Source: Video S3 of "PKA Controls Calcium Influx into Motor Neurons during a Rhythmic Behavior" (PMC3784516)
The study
The authors examine how cAMP signalling acts in the GABAergic neurons AVL and DVB during the defecation motor program, a repeating behaviour that includes contractions of posterior body wall muscle and enteric muscle. They use mutants, transgenes and calcium imaging in living worms.

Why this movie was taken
It shows one representative defecation cycle in a young adult unc-25(e156) mutant, which lacks the enzyme that makes GABA, for comparison with other genotypes. The worm also carries unc-13(s69), which nearly paralyses it for imaging and lengthens the cycle. The calcium sensor GCaMP3 (green, brighter when calcium rises) is expressed in AVL and DVB; DVB is in the tail region, where its synaptic region contacts enteric muscles. Single green-channel view, 40× objective, worm on its side on an agarose plate with food, 4 frames per second. The printed clock runs from 27.276 to 42.260 s. No scale bar; neuron parts are not labelled.

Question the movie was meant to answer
In a worm that cannot make GABA, what do DVB calcium and the tail-region muscles do during a defecation cycle?

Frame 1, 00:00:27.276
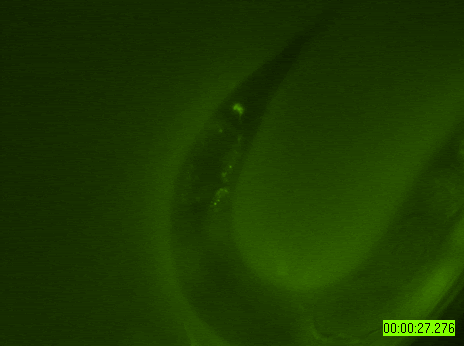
This is the tail of a young adult worm, tapering to its tip beyond the brightest signal, and it appears to be between contractions. From other work, an intestinal calcium oscillator times the defecation cycle. Posterior body wall muscles contract first. A few seconds later, peptide from the intestine activates AVL and DVB through a G-protein-coupled receptor that raises cAMP. Calcium then enters the neurons and they release GABA, which here excites rather than inhibits: it opens the EXP-1 cation channel on enteric muscles, which squeeze out gut contents.

This unc-25 mutant removes only the transmitter, so the movie asks whether DVB still receives its timing signal and raises calcium when its usual output to enteric muscle is missing. Because unc-13 also impairs synaptic vesicle release, the worm stays still enough to follow.

GCaMP3 is modest now, consistent with DVB at rest, though one frame cannot establish a baseline. The compact spot nearest the tail tip, with a short process, is probably part of DVB, either its cell body or its synaptic region. The fainter puncta farther forward could be neurites or autofluorescent gut granules; a calcium response should brighten DVB, whereas granules should only move with the tissue.

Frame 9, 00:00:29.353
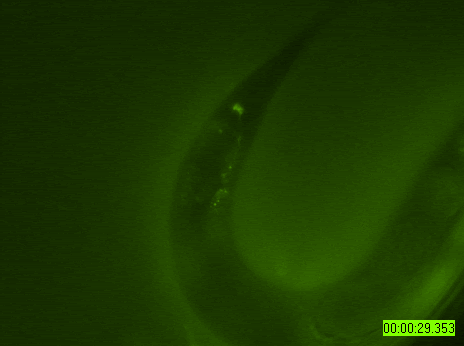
The tail stays at rest for these two seconds: neither its muscles nor DVB shows a response yet. The probable DVB spot keeps about the same GCaMP3 signal and the same place in the body, which supports the earlier reading of a resting neuron and gives a short baseline for judging any later rise. The body outline and internal puncta also hold their positions, so posterior body wall muscle has not visibly shortened and enteric muscle has not visibly pulled on the gut.

This quiet is expected between intestinal signals and says nothing yet about the loss of GABA, because a worm with normal GABA would also be still at this phase. Probably the intestinal calcium oscillator has not yet reached the point of triggering the posterior contraction, but intestinal calcium is not reported here. The forward puncta neither brightened nor moved, so neurite and gut granule both remain possible.

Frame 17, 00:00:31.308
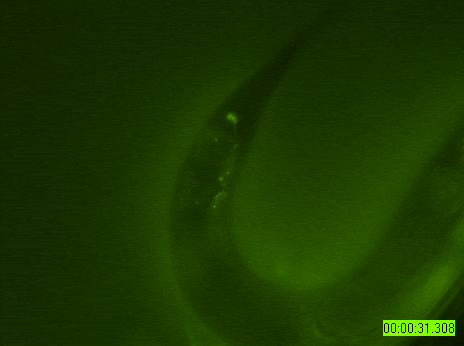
Posterior body wall muscle has probably just begun the contraction that opens the defecation cycle. The tail stays still until about 31.1 s, then within roughly 0.2 s shifts forward along the body axis. The probable DVB spot moves most, while the forward puncta move progressively less, so the tissue between them shortens. That gradient fits muscle shortening the tail better than drift of the whole worm.

From other work, the intestine triggers this step without neurons: its calcium rise drives proton release through the exchanger PBO-4, and the protons open PBO-5/PBO-6 channels on posterior muscle. That would explain why the step survives loss of GABA and impaired vesicle release.

GCaMP3 in the DVB spot does not clearly rise; its slight change in shape could come from tissue motion. With no DVB rise and the whole tail outline shifting, an enteric muscle contraction is less likely. If this is the posterior contraction, DVB's activation should come a few seconds from now.

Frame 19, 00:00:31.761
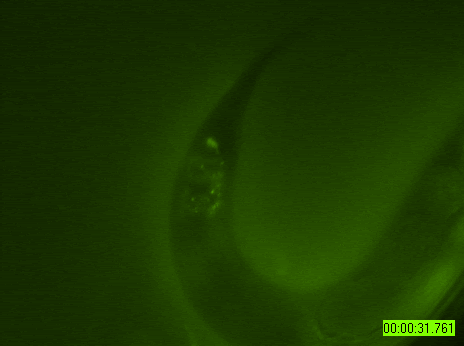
Posterior body wall muscle is still shortening, and the pull has now lasted more than half a second, which strengthens the reading of a posterior body contraction. The tail tip and the probable DVB spot travel forward at a fairly steady or slightly rising speed, the middle puncta move about half as far, and the most forward cluster barely moves. The tissue between spot and cluster has lost roughly a quarter of its length in under half a second, while the body bend farther forward stays put, so the worm is not simply sliding.

DVB GCaMP3 has not risen; the spot looks the same or slightly softer, perhaps from tilting out of focus. DVB therefore appears to be carried by the muscle rather than driving it. A few forward puncta look brighter and more crowded, but compression and refocusing could explain this, so it is not evidence of neuronal calcium. No separate enteric muscle contraction can be distinguished within this whole-tail shortening.

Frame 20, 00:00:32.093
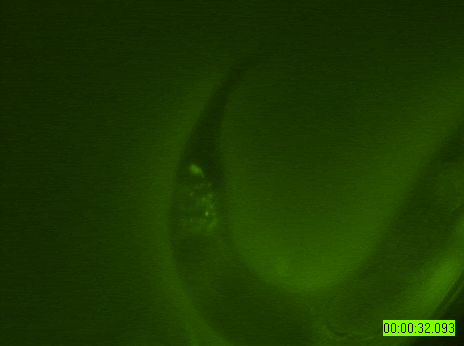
Posterior body wall muscle is still contracting, and the pull now reaches much farther forward. The probable DVB spot is again carried furthest, but the forward cluster that barely moved before now travels roughly half as far. The tissue between them loses only about another tenth of its length, so most of the new movement comes from ahead of the cluster. The outline of the body bend keeps its place, yet the tissue inside it and beyond it has begun to slide toward the head, about a third to a half as far as the cluster. Part of the cluster's travel is therefore shortening between it and the bend, and part is the body ahead moving forward.

This fits a contraction that starts near the tail and recruits muscle toward the head, though the nearly paralysed worm may also be slipping along its own track. In other work, the intestinal calcium wave spreads from posterior to anterior (PMC9374441), so proton release may be recruiting the muscle in that order, though neither is reported here.

DVB keeps its shape and short process without a GCaMP3 rise, so it still appears inactive. The forward puncta mostly move with the tissue, and some fade while others sharpen, which suits passive granules shifting through focus better than a shared calcium response.

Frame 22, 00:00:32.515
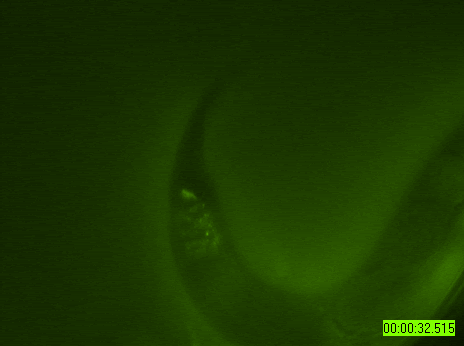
Posterior body wall muscle is still shortening the tail, but the pull is starting to ease: the probable DVB spot moves about a quarter more slowly in the second half of this interval than in the first. The forward cluster now travels roughly two-thirds to three-quarters as far as the spot, and the tissue between them loses only about a twentieth of its length, so the muscle nearest the tail tip is probably close to its shortest length. The tissue in the body bend and beyond it keeps sliding toward the head, about half as far as the cluster, although the outline of the bend does not move. Shortening between cluster and bend therefore accounts for only about half of the cluster's travel. The rest is forward movement of the body ahead, from muscle recruited farther forward or from the whole worm being drawn along its track; this view cannot separate them.

DVB's GCaMP3 shows no rise. The spot looks dimmer than at rest, more elongated and tilted, as expected if moving tissue rotates it out of focus, and the puncta travel together without a shared brightening. About 1.4 s into the contraction, this silence does not imply a defect from losing GABA, because DVB normally activates a few seconds after posterior contraction begins. No separate enteric muscle contraction is distinguishable.

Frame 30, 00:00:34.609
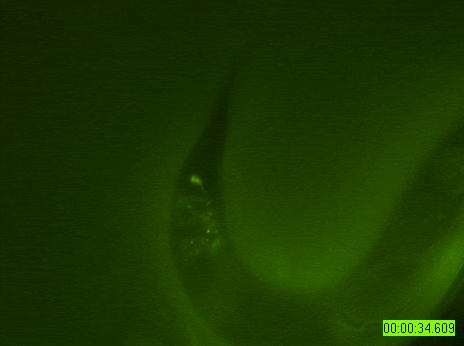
Posterior body wall muscle finishes contracting, holds, and then starts to relax. The probable DVB spot slows to its furthest forward point at about 33.3 s, roughly 2.2 s after contraction began. It stays nearly still for about half a second, then moves back toward the tail with increasing speed. By 34.6 s it has travelled more than twice as far back as the brightest forward punctum, so the tissue between them has re-lengthened by over a third along the body axis. The muscle nearest the tail, which shortened first, therefore appears to be relaxing first, probably as the proton signal from the intestine fades there and its channels close. The tissue in and beyond the body bend does not return: it keeps its new headward position while the tail re-extends, so the worm has probably been drawn forward.

DVB's spot recovers the brightness it had before the contraction, which undoes the dimming from tilt and focus rather than showing calcium entry. This is still early for DVB: in the study's unc-13 recording with GABA (Video S1), its calcium rises about 6 s after posterior contraction begins. The puncta spread apart as the tissue lengthens, and no separate enteric muscle pull interrupts the relaxation.

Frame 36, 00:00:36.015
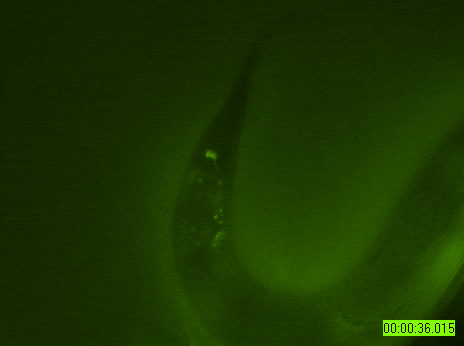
Posterior body wall muscle keeps relaxing, but the fast phase is over. The probable DVB spot covers about half of its tailward travel in the first 0.4 s, then drifts more slowly for the remaining second. It moves almost twice as far as the brightest forward punctum and more than three times as far as the cluster ahead of that, so the tissue from spot to cluster re-lengthens by roughly a quarter. The quick start and slow tail fit muscle losing active tension while the stretched cuticle and internal pressure restore length, though neither is measured here.

DVB is still at rest nearly 5 s after contraction began. Its spot stays compact with its process in view and holds the same GCaMP3 level as before the contraction, and the thin process shows no increase. The spot's smooth tailward motion shows no sharp forward tug, so no enteric muscle contraction is visible. Whether that reflects missing GABA depends on whether DVB fires.

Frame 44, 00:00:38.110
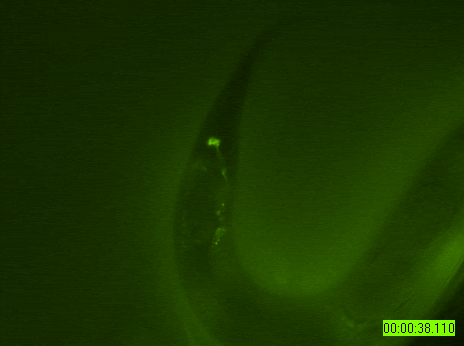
DVB fires without GABA, about 5.4 s after posterior contraction began. GCaMP3 rises first in the process leading forward from the compact spot and in a swelling along it: both are lit by 36.56 s and brightest at about 36.8 to 37.0 s. The spot, probably the cell body, starts to brighten at about 36.8 s and peaks near 37.3 s. The nearby puncta do not brighten, so refocusing is an unlikely cause; this also favours gut granules over active neurites. The process and swelling fade from about 37.3 s while the spot stays bright, perhaps because calcium clears more slowly there. A spike that starts in the neurite would fit other work in which AVL excites DVB through gap junctions at their shared neuromuscular junctions, on top of the peptide NLP-40 acting through AEX-2 (PMC9120479). GABA synthesis is not needed for this response.

Enteric muscle gives no visible response: the spot keeps drifting tailward, with no forward tug and no expelled gut contents. In the unc-13 worm with GABA (Video S1), DVB's rise comes with similar timing, and within about half a second the tail tissue jerks forward and dark gut contents leave the anus. Loss of unc-13 alone therefore does not block this step, which leaves missing GABA as the likely cause.

The body beyond the bend also shifts slightly toward the head from about 36.2 s. This could be the anterior body contraction, which AVL drives through a neuropeptide and which survives loss of unc-25 (PMC10349088), but the head is out of view.

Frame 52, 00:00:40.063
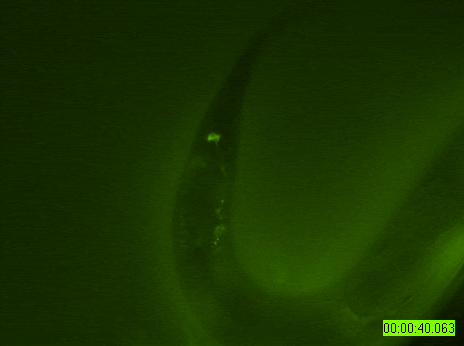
DVB is recovering from its single calcium rise. GCaMP3 in the process and swelling, already fading at 38.1 s, is back at its resting level by about 40.1 s. The compact spot dims more slowly, losing about four-fifths of its rise, and stays the brightest part. The forward cluster hardly changes and the brightest nearby punctum dims by about a quarter, so focus may contribute a little but cannot explain the fading. Pumps and exchangers are probably clearing calcium, faster in the thin process than in the spot, which is likely the cell body; the swelling is probably the synaptic region. No second rise appears, suggesting that the input was a brief pulse.

Enteric muscle still gives no visible response more than 3 s after DVB fired. In the unc-13 worm with normal GABA, the contraction follows the calcium rise by about half a second, so the expected moment has passed. The spot instead creeps tailward, more than the forward puncta, as the last of the posterior body wall shortening relaxes. Meanwhile the tissue beyond the body bend slides a little farther toward the head, so the posterior body lengthens at both ends instead of being pulled in. This strengthens the case for a failure downstream of DVB's calcium rise.

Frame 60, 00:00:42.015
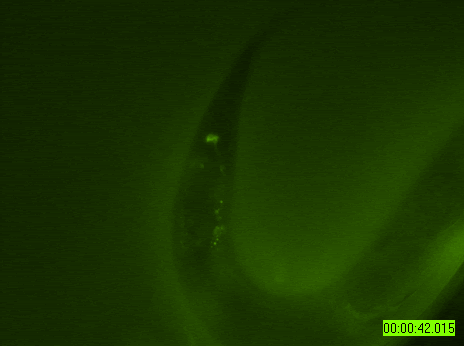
The tail has settled back to rest, and the cycle appears to end without an enteric muscle contraction. DVB's calcium rise is over: GCaMP3 in the process stays at its faint resting trace, the compact spot dims the last step toward its resting level, and no second rise follows. The tailward creep has stopped, so posterior body wall muscle has probably finished relaxing. The spot now shifts only very slightly and gradually, about a hundredth of its travel in the posterior contraction. In the unc-13 worm with GABA, the enteric contraction moves the same structure about a quarter of that travel.

More than 5 s after DVB fired, a delayed enteric response is unlikely. Over this cycle, the worm made its posterior contraction and DVB raised calcium, but no enteric muscle movement was seen. This places the probable failure between DVB calcium and muscle, where GABA normally acts. Although unc-13 is important for vesicle release at many synapses, the unc-13 control expels gut contents normally, so missing GABA is the likely cause rather than the imaging background. Enteric muscle calcium is not reported, so a weak response without shortening could be missed.

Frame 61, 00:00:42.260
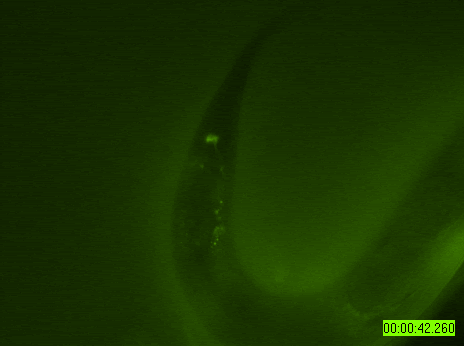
The tail stays at rest over this last quarter second: neither DVB nor the muscles do anything new. DVB's compact spot keeps the same low GCaMP3 signal, and neither it nor the forward puncta move noticeably, so there is no late enteric muscle pull before the recording ends. The thin process running forward from the spot is slightly easier to trace, but the spot does not brighten with it, so a small focus change or frame-to-frame noise is more likely than renewed calcium entry.

The movie therefore ends about 5.5 s after DVB's single calcium rise with the system quiet, probably until the intestinal oscillator starts the next cycle. The earlier conclusion stands: in this one animal, DVB received its timing signal without GABA, but no enteric muscle contraction was seen.

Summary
From other work, an intestinal calcium clock triggers posterior body wall muscle through protons. Seconds later, intestinal peptide raises cAMP signalling in AVL and DVB, whose calcium-dependent GABA release excites enteric muscle. In this GABA-deficient worm the tail rested from 27.3 to 31.1 s. Posterior body wall muscle then shortened it, apparently starting near the tail end and spreading forward, and from about 32 s the body beyond the bend was also drawn headward. Shortening peaked at about 33.3 s, held for half a second, then relaxed quickly until about 35 s and slowly thereafter. DVB showed no GCaMP3 rise while being carried by this contraction. From 36.56 s, about 5.4 s after the contraction began, GCaMP3 rose abruptly in DVB's process and in a swelling on it, and from 36.8 s in the probable cell body. It faded from about 37.3 s, faster in the process. No enteric muscle pull or expulsion followed, and the tail was quiet by 42.3 s, although the worm had not returned to its starting position.

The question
The movie answers this for one cycle. DVB raised calcium once without GABA: its process and swelling are still lit at 38.110 s but not at 36.015 s, and are faint again by 42.260 s. Posterior body wall muscle contracted strongly, as seen from 31.308 to 34.609 s. No enteric muscle contraction was visible during or after the calcium rise, through 42.260 s. In the study's unc-13 worm with GABA (Video S1), DVB fires about 6 s after posterior contraction starts, and within about half a second the tail tissue jerks forward by about a quarter of its earlier travel and gut contents are expelled. The unc-13 background therefore does not explain the missing step. The failure lies downstream of DVB calcium, and missing GABA is the likely cause. Limits are one cycle per genotype and no direct report of enteric muscle calcium.

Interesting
1. The contraction appeared to recruit muscle from the tail forward, and the tail-end muscle relaxed first. This could follow an intestinal calcium or proton wave. Moderately sure of the order, unsure of the cause. Image intestinal and muscle calcium together, then repeat in *pbo-4* mutants.

2. GCaMP3 rose in DVB's process and swelling about 0.2 s before the probable cell body, and lost half its rise in about 0.8 s after its peak, against about 1.4 s in the cell body. The spike may start in the neurite, where AVL is electrically coupled to DVB in other work (PMC9120479), and thin neurites may clear calcium faster. Sure of the order, fairly sure of the decay difference. Use faster imaging with a calcium-insensitive reference and a synaptic marker, and repeat in *inx-1* mutants.

3. The tissue between DVB and the forward cluster regained at least its starting length, yet both ended headward of where they began, and so did the tissue beyond the body bend, by a similar distance. The whole visible body therefore moved forward, partly during the posterior contraction and again in small steps from about 36.2 s and 38.1 s, when DVB had fired or was about to. The later steps could be an anterior body contraction, which AVL drives by peptide and which does not need GABA (PMC10349088), or passive slipping. Sure of the displacement, unsure of the cause. Film the whole worm with AVL in view, with and without *flp-22*.

